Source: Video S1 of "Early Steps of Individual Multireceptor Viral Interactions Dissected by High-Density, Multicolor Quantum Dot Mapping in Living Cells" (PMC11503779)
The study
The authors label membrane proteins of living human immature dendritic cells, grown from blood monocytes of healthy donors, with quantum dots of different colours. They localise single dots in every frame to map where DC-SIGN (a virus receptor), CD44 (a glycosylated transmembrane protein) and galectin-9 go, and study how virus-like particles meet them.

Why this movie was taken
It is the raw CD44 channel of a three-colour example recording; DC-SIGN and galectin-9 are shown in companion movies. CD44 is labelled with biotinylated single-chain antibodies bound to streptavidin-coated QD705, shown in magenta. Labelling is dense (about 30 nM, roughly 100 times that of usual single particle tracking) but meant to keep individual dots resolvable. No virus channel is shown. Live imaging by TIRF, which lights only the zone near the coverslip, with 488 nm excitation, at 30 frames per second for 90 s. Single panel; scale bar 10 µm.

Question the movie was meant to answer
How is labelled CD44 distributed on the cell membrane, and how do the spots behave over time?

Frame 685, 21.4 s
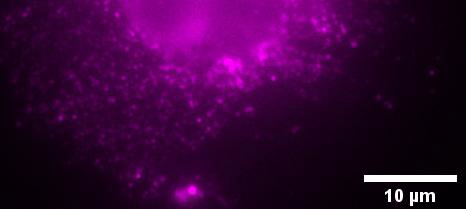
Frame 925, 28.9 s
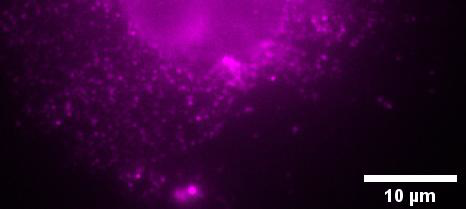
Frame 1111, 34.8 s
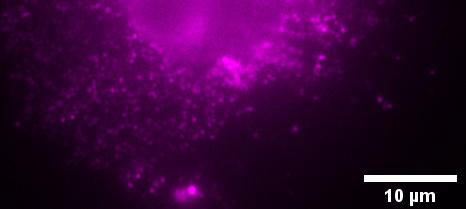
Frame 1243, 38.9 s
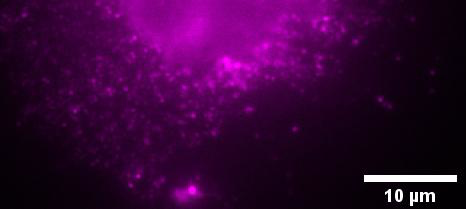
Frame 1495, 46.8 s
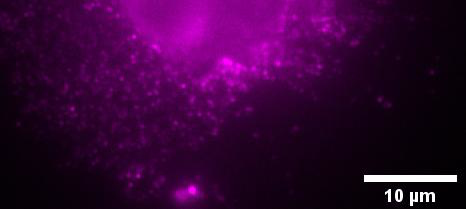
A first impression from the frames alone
One lamellar CD44 punctum stays pinned to one site for about a minute amid reshuffling neighbours. Seen: a punctum recurs at nearly the same position, within roughly 0.2–0.3 µm by eye, in most close-ups from about 20.5 s to 90 s, and possibly earlier. Most lamellar puncta lose their match within seconds. Notes 5 and 15 mention held puncta but do not establish how long this one lasts. Known: in endothelial cells, quantum-dot-labelled CD44 is immobilised for seconds at a time (PMC7548125, cited in the notes). If this is one surface CD44 complex, its hold is far longer and suggests a durable cortical or substrate anchor, a crosslinked cluster, or a docked endosome. A dot stuck to glass under the cell is the main dull alternative. Chance re-occupation is less likely at this precision over so many samples, but it is not excluded without tracking.

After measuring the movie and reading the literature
A slow three-colour spot in a dendritic cell
One bright CD44 spot on the underside of one dendritic cell stays within a few hundred nanometres for about 70 seconds, but it creeps rather than being fixed, and DC-SIGN and galectin-9 label move with it, much as the source paper already plots for another site.

No perturbation or second cell is available, so what holds this spot is untested. What follows concerns one spot in one cell.

The first reader saw, in stills, a CD44 punctum apparently held in place for about a minute. Tracking confirms the persistence. The best-matching spot, 5.3 µm from the bright marginal patch, is found in every sampled frame from about 20 s to the end: 70.8 s unbroken within 0.32 µm. A typical lamella site keeps a dot for 1.7 s, and 99% for under 12 s. Before about 19 s several puncta share the area, so its earlier history is unknown.

"Pinned" is too strong. Its mean squared displacement climbs about tenfold, to 0.041 µm² at 31 s, while an off-cell spot and the far-end aggregate stay flat. That rules out stage drift and argues against a dot stuck to glass. One other isolated spot also drifts, so not every spot beyond the lamella is fixed.

The companion channels change the reading. DC-SIGN and galectin-9 spots sit on the CD44 spot, pass threshold in 98% and 100% of frames from 20 to 90 s, and wander with it; shared jitter exceeds shifted controls in all four comparisons, one only narrowly. Bleed-through is too weak: the brightest DC-SIGN dots leave about 3 units in CD44, where this spot has 27. A single anchored CD44 molecule is therefore unlikely. A surface platform or early endocytic carrier is favoured, but a cell-bound aggregate of mixed dots is a serious rival, since an off-cell spot also shows all three colours.

Does this generalise within the cell? Weakly. Both partners exceed all displaced controls in 2 of 218 tracks of 1-2 s and in 8 of 22 of 20 s or more, but 14 of those 22 lack at least one partner, the correlation is about 0.2, and longer tracks pass the threshold more easily.

The result is also close to what the authors show. Figure 3 plots CD44, galectin-9 and DC-SIGN together at one site for about 80 s; Figure 2 gives a slow component near 30 s and Figure S3 a nearly immobile CD44 tail. They propose CD44-actin linkage bridged by galectin-9. Endothelial CD44 is known to immobilise for seconds. What remains new is one more instance, in raw video without a virus channel, with motion and bleed-through controls. It is real, but ordinary for this system.

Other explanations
1. Multi-colour quantum-dot aggregate bound to the cell (about 25%). For: three-colour off-cell spot; added Gal-9 could bridge, and that step was washed only once. Against: free biotin was used as a block. Not excluded.
2. Single CD44 molecule on a lasting cytoskeletal anchor, the first reader's leading idea (about 5%). Against: three labels move together, no long dark period. Anchoring of the whole assembly is untested.
3. Dot or clump fixed to glass (about 3%). Against: rising MSD.
4. Bleed-through or compression artefact (about 1%). Against; separately encoded files agree.
5. Different dots passing through (about 1%). Against: checks.

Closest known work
PMC11503779 (source, opened) is the nearest: Figure 3 plots the three proteins held together at one site for about 80 s. Left as new: only another instance, in raw video without a virus channel, with off-cell motion controls and a bleed-through check.
PMC7548125 (opened): quantum-dot CD44 immobilised for seconds at a time in 30 s endothelial recordings, spectrin-dependent; single molecules, different cell.
PMC12456409 (opened): galectin-9 interacts with CD44 on dendritic cells and changes CD44 cluster size; fixed dSTORM, no hold times.
PMC6098130 (opened): galectin-9 slows IgM-BCR on B cells; different receptor.
PMC10065798 (opened): immobile, actin-dependent Siglec-1 pool on dendritic cells; different receptor.

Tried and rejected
(201,116): recurrent by eye but different spots visit it. (192,102): shorter hold, also three-coloured and co-moving. Amplitude correlation: uninformative. "Long CD44 holds are generally tripartite": narrowed, since only 20 of 70 tracks of 10 s or more pass for both partners in a check (16 of 70 in a check, with other random offsets). Some long tracks have a DC-SIGN but no Gal-9 partner, e.g. (107,90), and some neither, e.g. (214,133). Overlay movie: saturated at the site.

